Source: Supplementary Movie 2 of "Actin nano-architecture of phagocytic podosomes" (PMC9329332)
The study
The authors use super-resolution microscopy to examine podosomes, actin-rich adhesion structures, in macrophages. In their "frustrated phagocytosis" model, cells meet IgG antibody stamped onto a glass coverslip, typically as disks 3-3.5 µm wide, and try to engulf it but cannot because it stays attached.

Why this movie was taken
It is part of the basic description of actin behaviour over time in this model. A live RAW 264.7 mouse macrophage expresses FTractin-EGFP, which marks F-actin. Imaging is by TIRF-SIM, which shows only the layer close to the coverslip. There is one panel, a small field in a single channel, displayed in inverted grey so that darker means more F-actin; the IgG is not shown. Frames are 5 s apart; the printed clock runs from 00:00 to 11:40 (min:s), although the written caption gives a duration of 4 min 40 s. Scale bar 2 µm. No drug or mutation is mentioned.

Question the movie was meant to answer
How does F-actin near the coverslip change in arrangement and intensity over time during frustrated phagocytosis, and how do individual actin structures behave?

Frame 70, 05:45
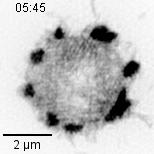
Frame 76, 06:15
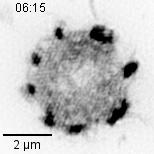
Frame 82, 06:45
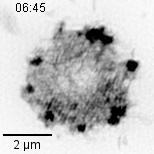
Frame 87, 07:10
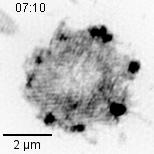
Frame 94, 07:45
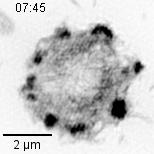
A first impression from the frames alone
A thin spike stays at the lost core's site, and the new core forms at its base. Seen: the core shrinks from 06:25 and is nearly gone by 06:40-06:45, but a narrow F-actin spike still points outward from the site at 06:40-07:10 while the flanking margin is drawn in. Specks gather near its base at 07:10, and a core is back by 07:35-07:45, shifted only about 0.2 µm along the ring. The notes report re-nucleation but not the surviving spike. Inference: the spike may be a tether or retraction fibre holding membrane and adhesion at the IgG edge, which would give a physical basis for site memory in place of lasting receptor signalling alone.

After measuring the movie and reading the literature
Lost podosome returns beside a pre-existing edge spike
At one place on the ring a podosome's actin core faded for about 30 seconds and re-formed about 0.2 µm away at the base of an outward actin point that was already there, but whether that point helped it return is untested.

The tests that would decide the idea, an adhesion or membrane marker, many losses with and without spikes, or cutting the spike, cannot be run on this movie. What follows is one event in one cell.

When macrophages try to swallow antibody fixed to glass, they build a ring of podosomes around it. The first reader saw one lose its actin core while a thin spike stayed, and the new core form at the spike's base.

The pixels support this, with corrections. The top-left core falls from near saturation at 06:20 to about lamellar level by 06:40, stays weak for 30-35 s, and is back by 07:10-07:20, earlier than reported. A residual speck stays at the spike root until 07:00. The new core first appears about 0.2 µm away, mostly inward; by 07:45 the displacement is mainly along the ring. The tip holds its place while the left flank withdraws 0.3-0.4 µm.

Three measurements go against a special role. The outward extension predates the loss by minutes and was earlier a thick actin column. The thin spike nearly fades at frames 90-91 and 110-111, so it is not one continuous object. And the point stands out even more in frames 99-107, with a core present. Outward points are also commoner at cores generally (22% against 6% of angle-frames).

One comparison exists. At 322° a core was gone for about 310 s, the margin withdrew 0.7 µm, and a core returned at the same angle, about 0.5 µm farther in, with no comparable spike. A robust spike is therefore not needed for angular return. But faint fibres linger there, at intensities no clearer than ordinary gaps, and recovery was about ten times slower. One event each way decides nothing. A scan of Movie 1 gave no clean case; Movies 7 and 8 were not scored.

The paper reports that podosomes sometimes dissolve and re-form in position, showing this ring in Fig. 1g but arrowing another podosome; the spike was not found in the passages read. The nearest paper opened, PMC4179490, explains return at the same or adjacent sites in dendritic cells by a stable beta2-integrin array. Talin and paxillin around these podosomes make that plausible here, by inference.

Verdict: a real but single observation, a new instance of a known behaviour. Seen: a point outlasting a core, and the new core at its base. Untested: that it holds adhesion or carries memory.

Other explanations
1. Spike as tether giving site memory (the reader), about 12%. For: tip holds while flank retracts; core back at its base in 30-35 s against about 310 s at 322°, where the margin withdrew. Against: one event; 322° returned without a comparable spike; the spike is not continuously traceable afterwards. 322° is not a clean refutation, because faint fibre fragments are visible there; their intensity (98th percentile 29-48 in f77-97) is no clearer than at ordinary gaps (20-66).
2. The core never fully dissolved: actin thins, shifts, or lifts in the TIRF layer, then re-brightens, about 20%. For: speck of 152-176 persists to f85. Against: the f86-87 specks appear about 0.25 µm inward of it, apparently separate.
3. SIM or display artefact, under 5%: frame after frame, three thresholds.
4. Independent filopodium, a few per cent: cannot be told from a retraction fibre without a membrane marker.

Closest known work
NEAREST OPENED: PMC4179490: dendritic cells; long-lived beta2-integrin array; about 17% of sites host a returning core at the same place, more directly adjacent. Same: return at the same or adjacent site, explained by persisting adhesion. Different: podosome clusters, no IgG disk, no edge spike. Left as new: only the observation, once, of an outward actin point outlasting a phagocytic podosome core, with the next core at its base.
PMC9329332 (source, opened): same-site dissolution and re-formation, no spike described.
PMC6425032 (opened at passages): adhesion turnover in frustrated phagocytosis; no spike in passages returned.
PMC8585483 (opened at passages) and PMC9560619 (opened, no match for re-formation terms).
PMC4167701 (abstract only): filopodial shaft adhesions mature only with nearby lamellipodium advance/retraction cycles, in fibroblasts.
PMC10202956 (abstract only): podosome height oscillations.

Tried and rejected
Counting losses by fixed angle in the main movie: adjacent angles repeat one event, and sliding or merging cores look like losses. The same method in Movie 1: 67 raw angle calls, mostly arrivals or sliding, and the inspected candidate had scan-line artefacts. 11° site (low f73-100, back at about 5-10°, protrusion about -0.2 to -0.3 µm) not counted as a clean spike-free return: actin may have merged with the large neighbour. Left 160-180° site splits and shifts. 'No fibre at all at 322°' dropped. My first statement that the initial shift was mainly along the ring was wrong and is corrected. First ring fit replaced.

